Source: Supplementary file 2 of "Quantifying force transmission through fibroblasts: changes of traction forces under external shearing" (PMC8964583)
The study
The authors push a calibrated glass microneedle against the nucleus of single mouse embryonic fibroblasts (expressing mNeonGreen-zyxin) spread on a fibronectin-coated polyacrylamide gel (about 16.5 kPa), and use bead displacements in the gel to calculate the forces under the cell.

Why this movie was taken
It supplies the raw data for traction force microscopy. White dots are fluorescent marker beads (nominal 50 nm, Flash Red) embedded in the gel, imaged with an RFP filter and 40x objective. The cell and its zyxin are not labelled in this channel. The needle moves horizontally at 5 µm/s. Bead and phase contrast images were taken alternately at 0.85 frames per second; it is unclear whether this rate is per channel. A reference image was also taken after the cell was removed; whether it is included is unsure. Single panel, 23 frames, no clock. Scale bar 40 µm.

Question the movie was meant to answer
Do the beads in the gel move while the needle pushes the cell, and if so where, when and in which direction?

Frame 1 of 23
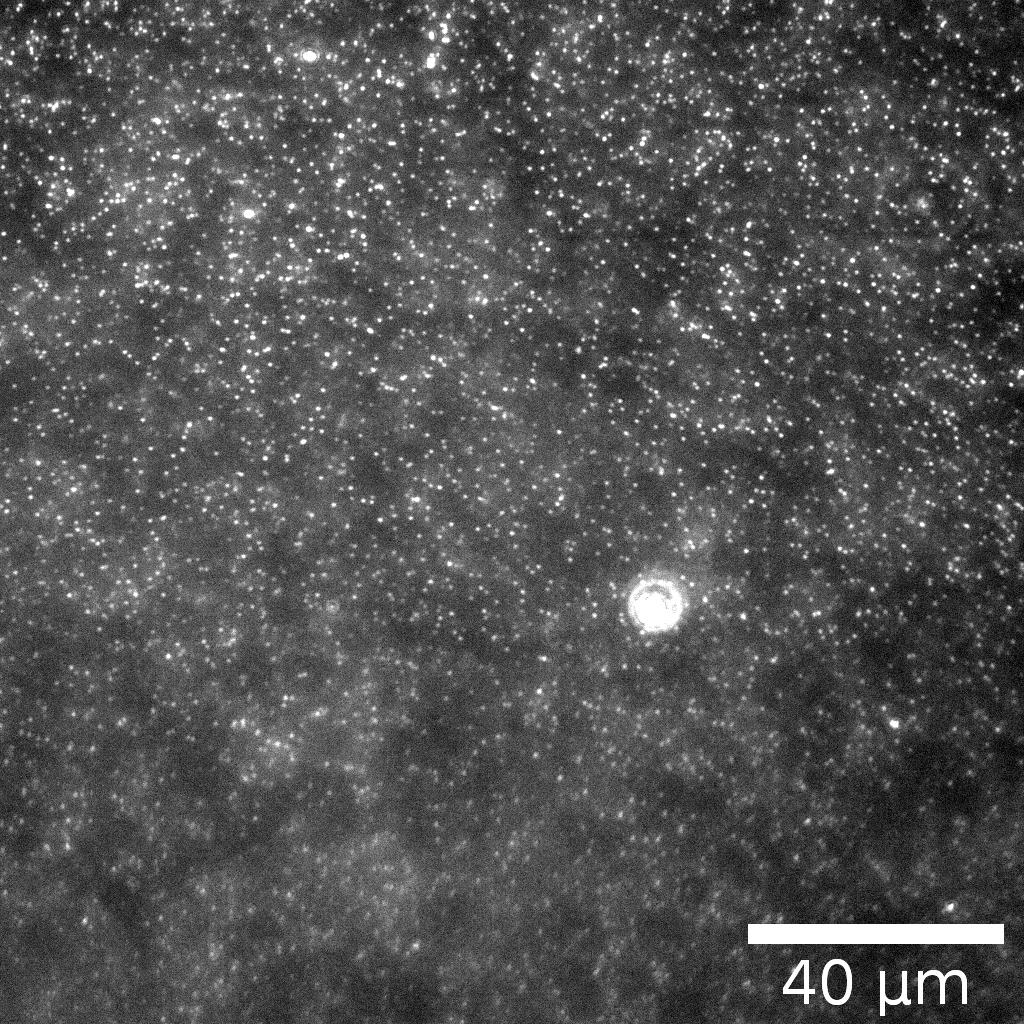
A mouse embryonic fibroblast, invisible in this channel, grips a fibronectin-coated elastic gel, and the beads in that gel report how the cell pulls on it. In fibroblasts generally, integrins bind fibronectin and cluster into focal adhesions, where talin, vinculin and zyxin couple them to actin stress fibres. Myosin II keeps those fibres tense, so a spread cell normally pulls the gel inward beneath its adhesions even at rest. The nucleus is tied into the same network, largely through LINC complexes in its envelope that bind actin and, via linkers, intermediate filaments.

The paired phase contrast film of this cell supplies what the beads cannot: a body with a broad lamella, one short side arm and a long tapered arm ending in a foot. The needle already lies across the body on the lamella side of the nuclear region, so contact has been made, and it will be pushed from there toward the nucleus and the tapered arm.

For now the gel shows only a bead configuration, which probably already contains the cell's resting traction; one frame cannot reveal that strain without the cell-free reference. The beads are sharp beneath most of the cell and blurred beyond the foot, where displacements will be less reliable. The bright, ringed disc, about 8 µm wide, lies on bare gel outside the cell and is probably an aggregate or debris, not an adhesion.

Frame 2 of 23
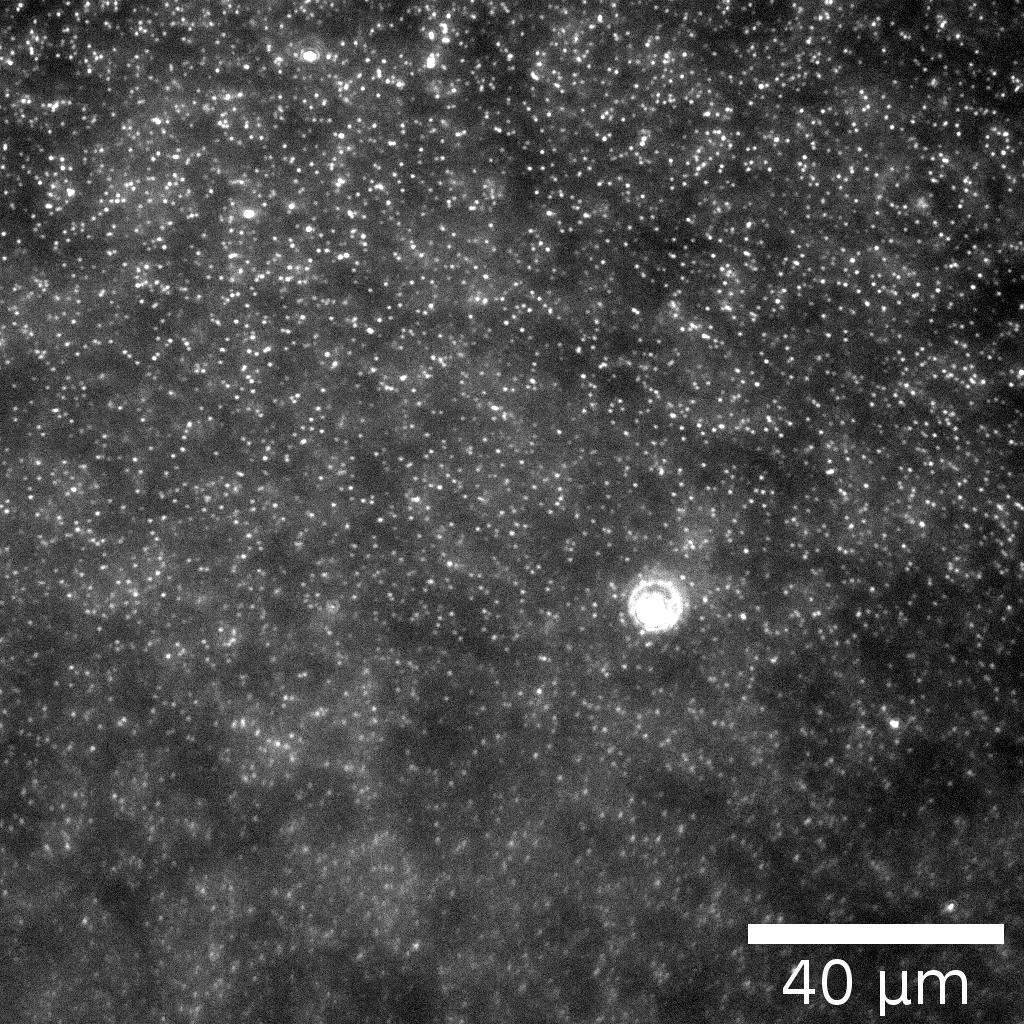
The fibroblast has not measurably changed its pull on the gel. Averaged beneath the lamella and the nuclear side of the body, the beads shift by less than 0.01 µm, no more than the beads in cell-free gel.

Actomyosin tension and adhesion turnover generally change over tens of seconds to minutes, so a gap of about 1.2 seconds should leave the cell's own traction nearly constant. This makes the pair a useful baseline.

The needle is nevertheless moving. In the paired phase contrast film it advances about 1.5 µm across the cell between these frames, while a dark body in the nuclear region, probably a nucleolus, moves only about 0.2 µm and the gel not at all. Soft cytoplasm and slack in the cytoskeleton are probably taking up this first part of the push before the actin network tightens on its adhesions.

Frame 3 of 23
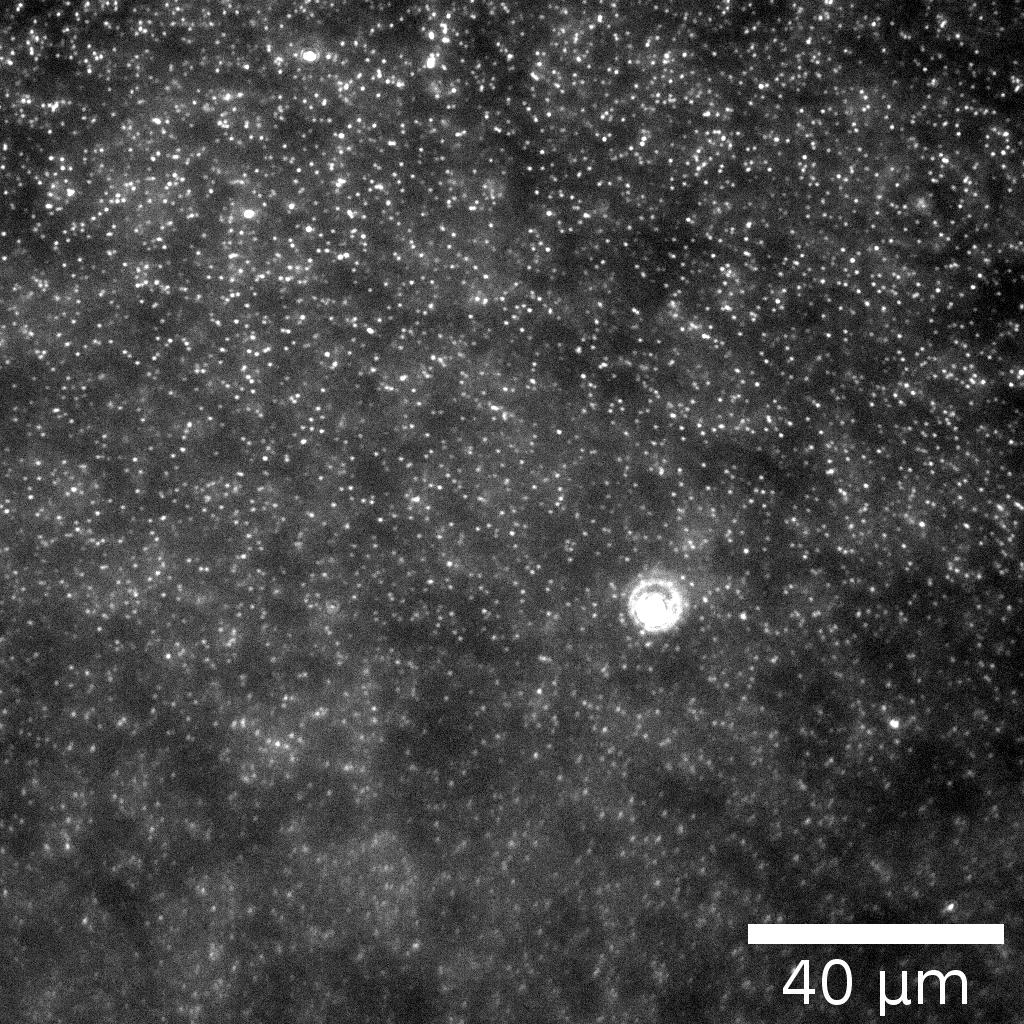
The fibroblast begins, just detectably, to drag the gel: beads beneath the outer margin of its lamella have moved about 0.03 µm in the direction of the push, while beads outside the cell scatter by only about 0.01 µm with no common direction. Averaged over the lamella the shift is still only about 0.01 µm, so this is at the limit of detection.

Its place is informative. The lamella lies behind the needle, on the side the cell body is being pushed away from, so adhesions there should be the first to be pulled harder when the body is displaced. Stress fibres running from the nuclear region to the lamella margin would carry load this way, although the fibres themselves are not visible here.

The needle has advanced about 3.5 µm, in about 2.3 seconds, for this small response. Most of the push is therefore still being absorbed by deformation of the needle and of the cell, with only a trace reaching the adhesions.

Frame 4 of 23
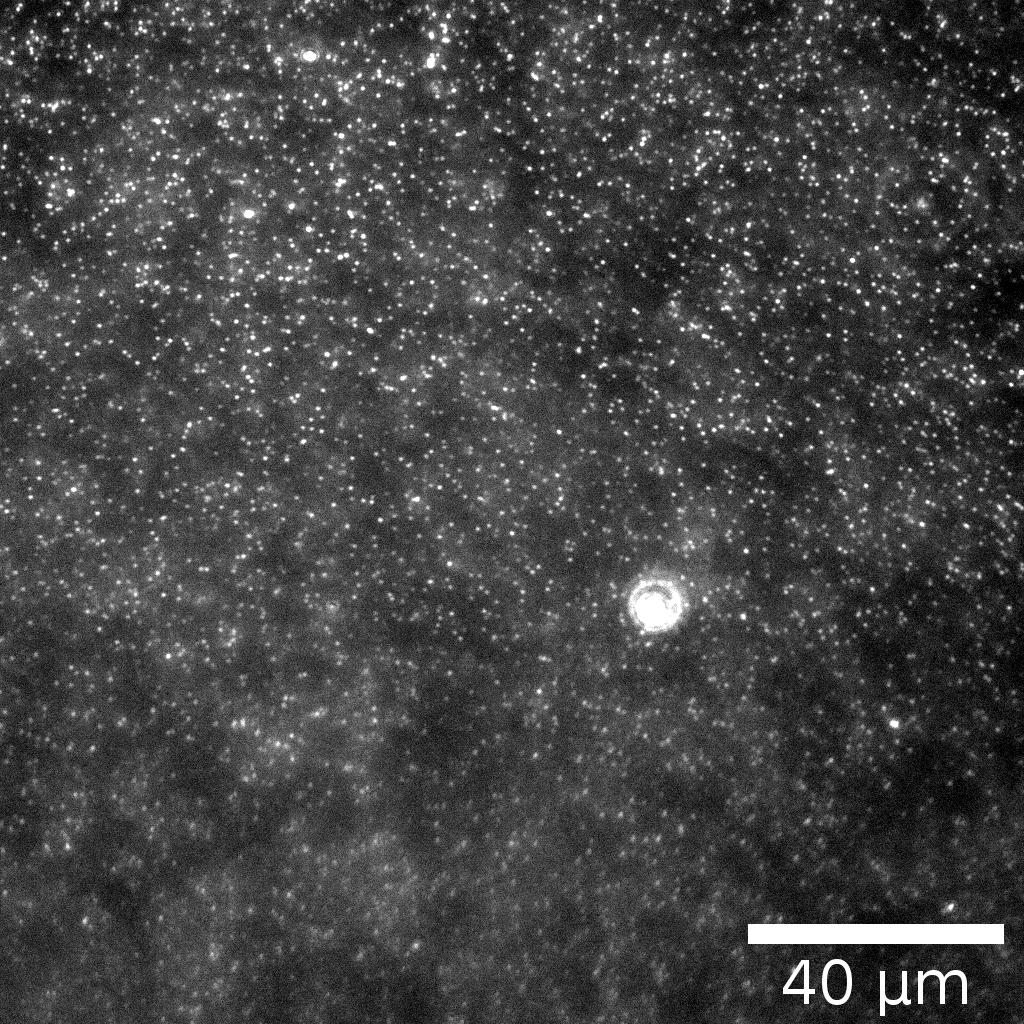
The fibroblast keeps a small added pull on the gel, about 0.03 µm beneath the outer lamella margin and in the direction of the push, and the gel under the nuclear side of the body starts to follow by 0.01 to 0.02 µm. These shifts are a fraction of a bead's width, so the pattern looks unchanged to the eye, but they point the same way beneath the cell and are absent beneath bare gel.

About 3.5 seconds in, the needle's shaft has moved nearly 6 µm across the cell, the nuclear region about 0.5 µm and the gel a few hundredths of a micrometre. The displacement therefore shrinks strongly from needle to nucleus to gel. That is what a soft cell body on a much stiffer anchorage should do: the cytoplasm shears and the actin network stretches, passing only part of the load to the adhesions. The pushing is continuous, so the small gel response reflects compliance rather than a needle that is waiting.

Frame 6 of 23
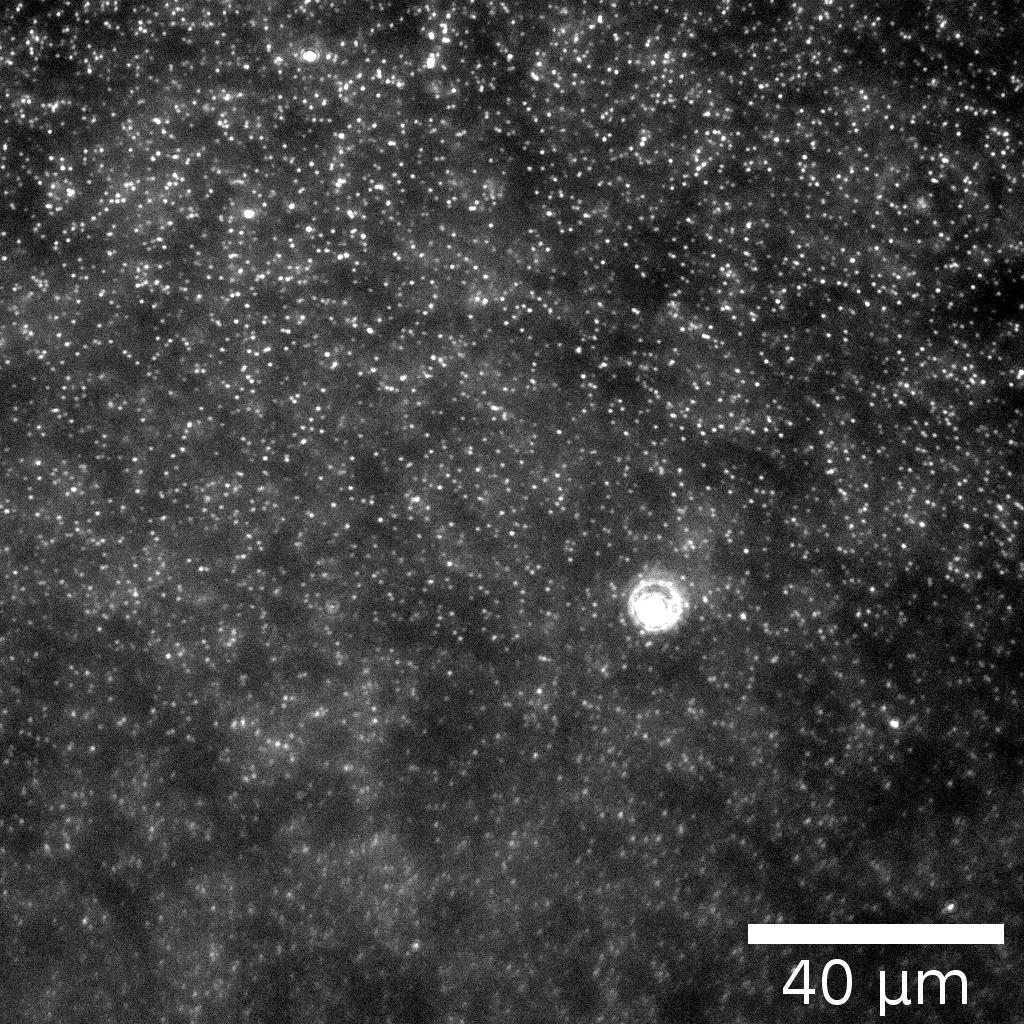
The fibroblast now pulls the gel steadily along with the push. Beneath the lamella the beads have shifted on average about 0.02 µm, and almost 0.05 µm under its outer margin, all in the push direction; gel under the side arm has not followed.

Polyacrylamide is nearly elastic, so it deforms almost as soon as load reaches an adhesion, and the gradual rise must come from the cell passing on load gradually. About 5.9 seconds in, the nuclear region has been carried about 0.8 µm, and the gel shift is growing roughly in step with it. A passive elastic link from the cell body through the cytoskeleton to the lamella's adhesions is enough to explain this; no active contraction is needed.

By rough estimate, 1 nN on a micrometre-wide adhesion would shift a gel of this stiffness by some 0.05 to 0.1 µm. The load per adhesion is therefore probably still small, shared among many.

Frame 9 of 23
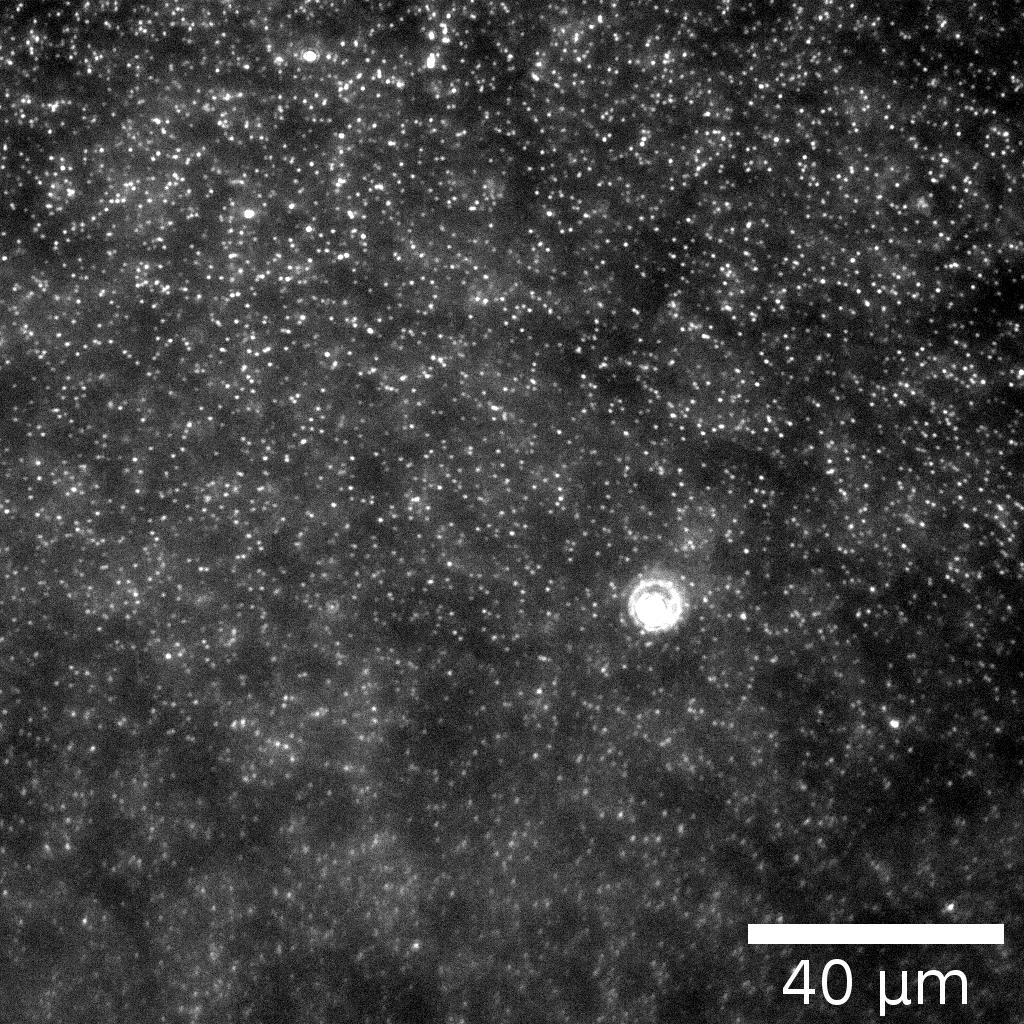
The fibroblast's added pull on the gel has about doubled since frame 6. Beads beneath the lamella have shifted about 0.04 µm on average and up to about 0.07 µm at its margin, in the push direction, and the foot of the opposite, tapered arm has moved about 0.05 µm the same way.

The same direction means different things at the two ends. At the lamella, a shift toward the cell centre adds to the cell's usual inward pull. At the foot, a shift away from the cell centre should relieve some of that pull. The push therefore probably redistributes traction, tightening the network behind the needle and slackening it ahead, while the side arm stays unaffected.

At about 9.4 seconds the needle tip lies beside the nuclear region, which has moved about 1.3 µm. The gel response keeps pace with that displacement without visible lag or burst. Stretch can raise fibroblast traction (PMC6299284), but nothing here separates such an active response from passive load transfer.

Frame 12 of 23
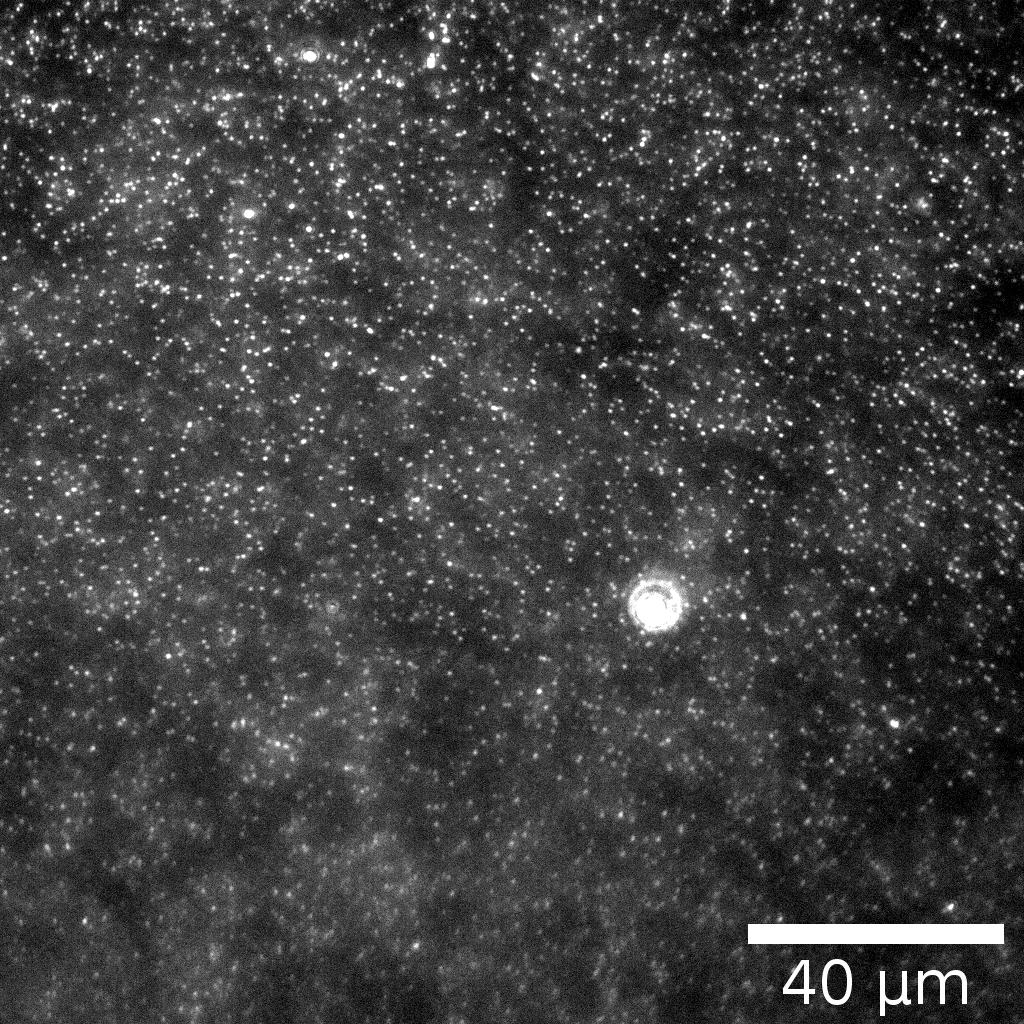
The fibroblast transmits still more of the push: the gel beneath the lamella has now moved about 0.06 µm on average and about 0.1 µm at most, and the patch next to the nucleus has caught up to about 0.07 µm. Early on the lamella's outer margin led; now the loaded zone extends inward toward the nucleus.

The adhesions nearer the cell body are therefore probably taking a growing share as the cytoskeleton between needle and lamella is drawn tight. About 12.9 seconds in, the nuclear region has moved about 1.7 µm, still roughly in proportion to the gel.

A calibrated microneedle bends under load, so its base can advance much farther than its tip. In the paired phase contrast film its shaft moves faster near the edge of the field than close to the tip, and its curve has reversed since frame 1, so load is building up in the glass as well as in the cell.

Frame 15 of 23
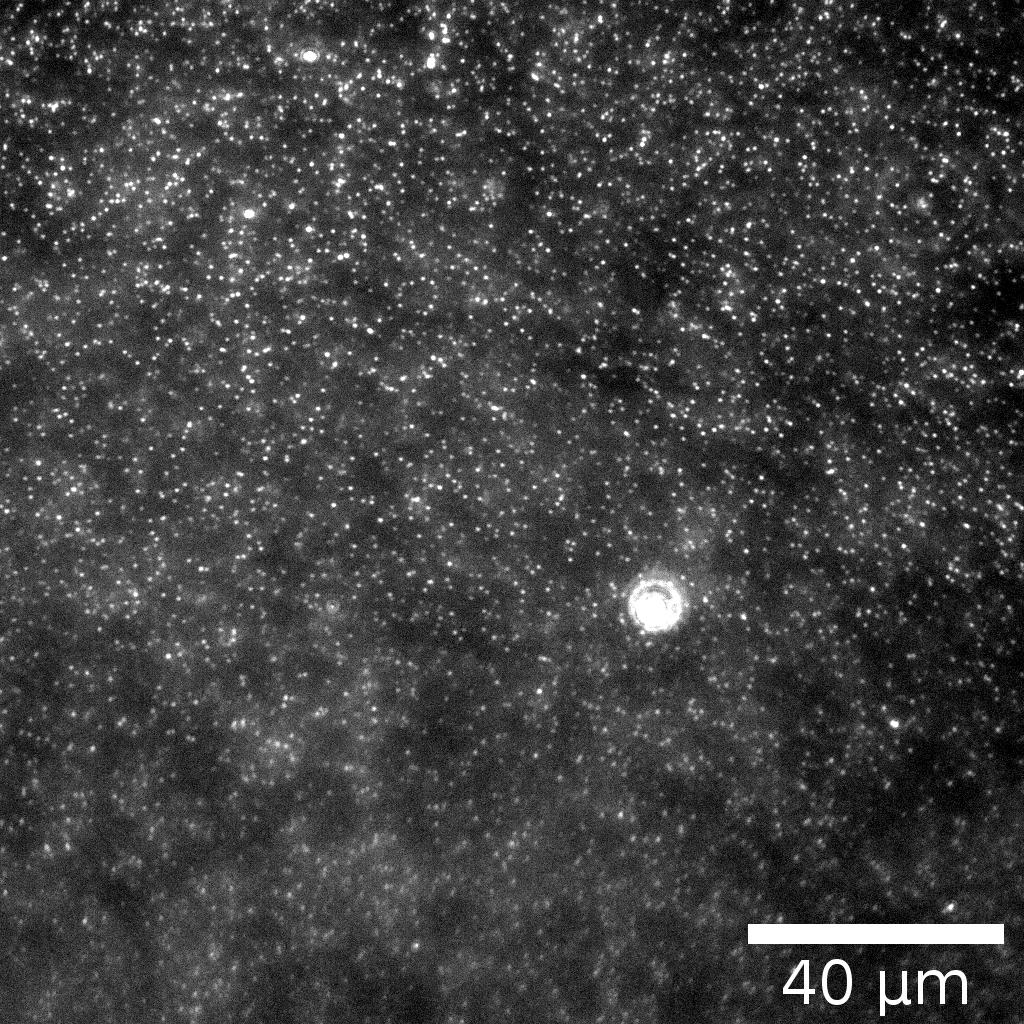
The fibroblast's grip holds while the load keeps rising. Beads beneath the lamella have moved about 0.08 µm on average and up to about 0.14 µm, and the patch beside the nucleus now matches the outer margin at about 0.12 µm, all in the direction of the push. An adhesion that suddenly lost a large load would let the elastic gel spring back at once, and no such recoil interrupts the rise, so the adhesions in this region are probably holding.

The gel directly beneath the needle beyond the cell edge barely moves. The drag is therefore carried by the cell's adhesions and not by the glass rubbing on or pressing into the gel.

At about 16.4 seconds the nuclear region has been carried about 2.3 µm, some twenty times farther than the gel. The difference must be taken up by strain in the cell body and perhaps slip between nucleus and cytoskeleton.

